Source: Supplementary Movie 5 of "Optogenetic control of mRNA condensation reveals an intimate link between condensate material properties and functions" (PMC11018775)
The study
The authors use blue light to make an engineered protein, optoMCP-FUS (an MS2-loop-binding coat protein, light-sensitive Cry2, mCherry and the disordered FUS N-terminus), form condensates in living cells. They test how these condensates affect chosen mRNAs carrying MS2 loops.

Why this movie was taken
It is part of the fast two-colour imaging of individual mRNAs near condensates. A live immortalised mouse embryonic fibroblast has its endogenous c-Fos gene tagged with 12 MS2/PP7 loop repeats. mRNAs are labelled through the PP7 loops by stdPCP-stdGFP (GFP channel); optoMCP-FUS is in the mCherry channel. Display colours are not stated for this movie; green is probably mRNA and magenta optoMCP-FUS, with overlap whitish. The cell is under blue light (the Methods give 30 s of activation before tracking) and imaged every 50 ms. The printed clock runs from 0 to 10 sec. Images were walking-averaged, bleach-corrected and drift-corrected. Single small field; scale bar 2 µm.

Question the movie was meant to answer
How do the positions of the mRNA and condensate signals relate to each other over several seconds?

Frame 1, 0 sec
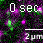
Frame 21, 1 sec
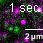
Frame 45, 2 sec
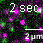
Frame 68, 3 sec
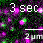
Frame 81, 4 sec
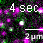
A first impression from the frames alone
A confined single mRNA is present first and an optoMCP-FUS punctum builds up on it. Frames: a compact GFP spot with almost no mCherry stays in place from frame 1. MCherry overlap is faint by frames 57-63, clearer at 81-101, and a distinct punctum from about 107. GFP does not rise to match. Inference: the transcript may seed condensation through coat protein on its MS2 loops that light then crosslinks, so the RNA would be a nucleation site and not cargo caught later. The quick change between frames 101 and 107, together with a sideways offset, also allows a pre-existing small condensate to have arrived and docked.

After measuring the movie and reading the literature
A tethered mRNA rides a growing condensate
One slow mRNA already sits beside a faint light-induced protein cluster when the movie starts, and over seven seconds that cluster brightens two- to threefold, while three neighbouring clusters with almost no mRNA signal also brighten.

The tests that would decide seeding could not be run: there is no two-colour record of the first 30 s of light, no loop-less mRNA movie and no volume imaging. What follows concerns one mRNA in one movie.

The slow mRNA at the lower left does gain coat protein. Its mCherry rises about threefold over frames 1-150 measured at the punctum, but only twofold measured at the GFP spot, where GFP itself rises about 1.5-fold. So mCherry outpaces GFP, but GFP is not clearly constant. Bleed-through is not the main cause, because two other GFP spots here and the Movie 4 mRNA show almost no mCherry, although two further GFP spots do.

The first reading needs two corrections. The mRNA is not bare at the start: a faint mCherry punctum lies about one pixel away from frames 1-10 on. And nothing jumps at frames 101-107: a ramp fits far better than a step. What changes there is a small leftward shift of the mCherry, with GFP following.

The mRNA looks tethered from the first frame. It moves as little as a condensate, about ten times less than two free mRNAs at 0.2 s, and shares the faint punctum's movements at half- to one-second lags. Against this, co-movement over quarter-second steps is weak, and in this crowded corner mCherry lies that close to 26% of positions by chance, rising to 46%.

Whether the mRNA seeded the cluster cannot be told. Three of three GFP-poor puncta also brighten, 1.25- to 1.84-fold. In Movie 4 the one punctum followed grows before lasting mRNA contact, and Movie 1 puncta brighten over tens of seconds. Yet this punctum has the steepest rise of six tracked, and the source's Fig. 1F, G show that loop-bearing mRNA promotes condensation.

Supplementary Fig. 3E shows this spot without comment. The authors told a reviewer that at this expression condensates form from unbound protein and not around mRNAs, while their text calls tagged mRNA an oligomerization scaffold. RNA seeding of engineered condensates is known from ArtiGranules, and mRNAs moving with granule edges are known. New here is a single trace.

I judge an early-tethered mRNA on a generally growing cluster most likely (about 60%), seeding about 20%, chance or depth overlap about 15%. Unprocessed traces from the first blue-light frame, for many mRNAs with and without loops, would settle it.

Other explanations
1. The mRNA seeded the cluster (about 20%). For: GFP clear while mCherry is faint; near each other from frame 1; steepest rise of six; loop-bearing mRNA lowers the saturation concentration ~20% and raises condensate amount in Fig. 1F, G. Against: cluster birth precedes the clip; 3 of 3 GFP-poor puncta grow; at least 2 visible mRNAs here and 1 of 1 in Movie 4 show no detectable mCherry; the authors state that condensates at this expression form from unbound protein.

2. Chance neighbours in a crowded region, or overlap in depth or focus change, without tethering (about 15%). For: 26-46% chance proximity and a GFP rise of ~1.5x at the GFP spot, which a focus change could give; single plane. Against: shared movement at 0.5-1 s lags not shared with the central condensate, and condensate-like slowness.

3. A ready-made condensate docked at frames 101-107 (under 5%). Against: pure step worse by 44 BIC units and no incoming punctum seen. The upper GFP-poor punctum does approach and overlaps from about frame 161; its light may add to the last bins before frame 150.

4. Bleed-through or bleach-correction gain: not the main cause.

The G-R offset is also about (-1.0,-1.1) px at GFP-positive spot (3,41) and (-0.8,-0.3) at the central one, so it may partly be leftover misregistration.

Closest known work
Nearest: PMC6642089 (opened, passages): endogenous RNA seeds nucleation of engineered ArtiGranule-Pumilio condensates in HeLa cells, from formation efficiency, number and size. Same idea; in the passages read, no single transcript is watched as a cluster grows on it.
PMC11018775 (source, opened): same system; mRNA as oligomerization scaffold, ~20% lower saturation concentration, stable association; argues against nucleation on mRNA at this expression.
PMC10526803 (opened, passages): single mRNAs confined at stress granule and P-body boundaries and moving with them; natural, already formed granules.
PMC11347133 (search opening only, not opened): many single mRNAs in stress granules are stationary or confined.
Left as new: only one trace of a single mRNA beside a punctum that brightens over seconds, without proof of seeding.

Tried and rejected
Docking at frames 101-107: pure step worse by 44 BIC units, no incoming punctum seen. GFP bleed-through: bare GFP spots lack mCherry. Bleach-correction gain: noise rises only ~10%. Shared drift as the cause of co-movement: the central condensate does not share it. Growth special to mRNA-bearing puncta: 3 of 3 GFP-poor puncta and the Movie 4 punctum grow too. Position alone as proof of tethering: dropped, chance proximity is 26-46%. "GFP flat": withdrawn, it rises ~1.5x in GFP-centred photometry. Frames after about 160 not used: the target overlaps its upper neighbour and the fit fails.

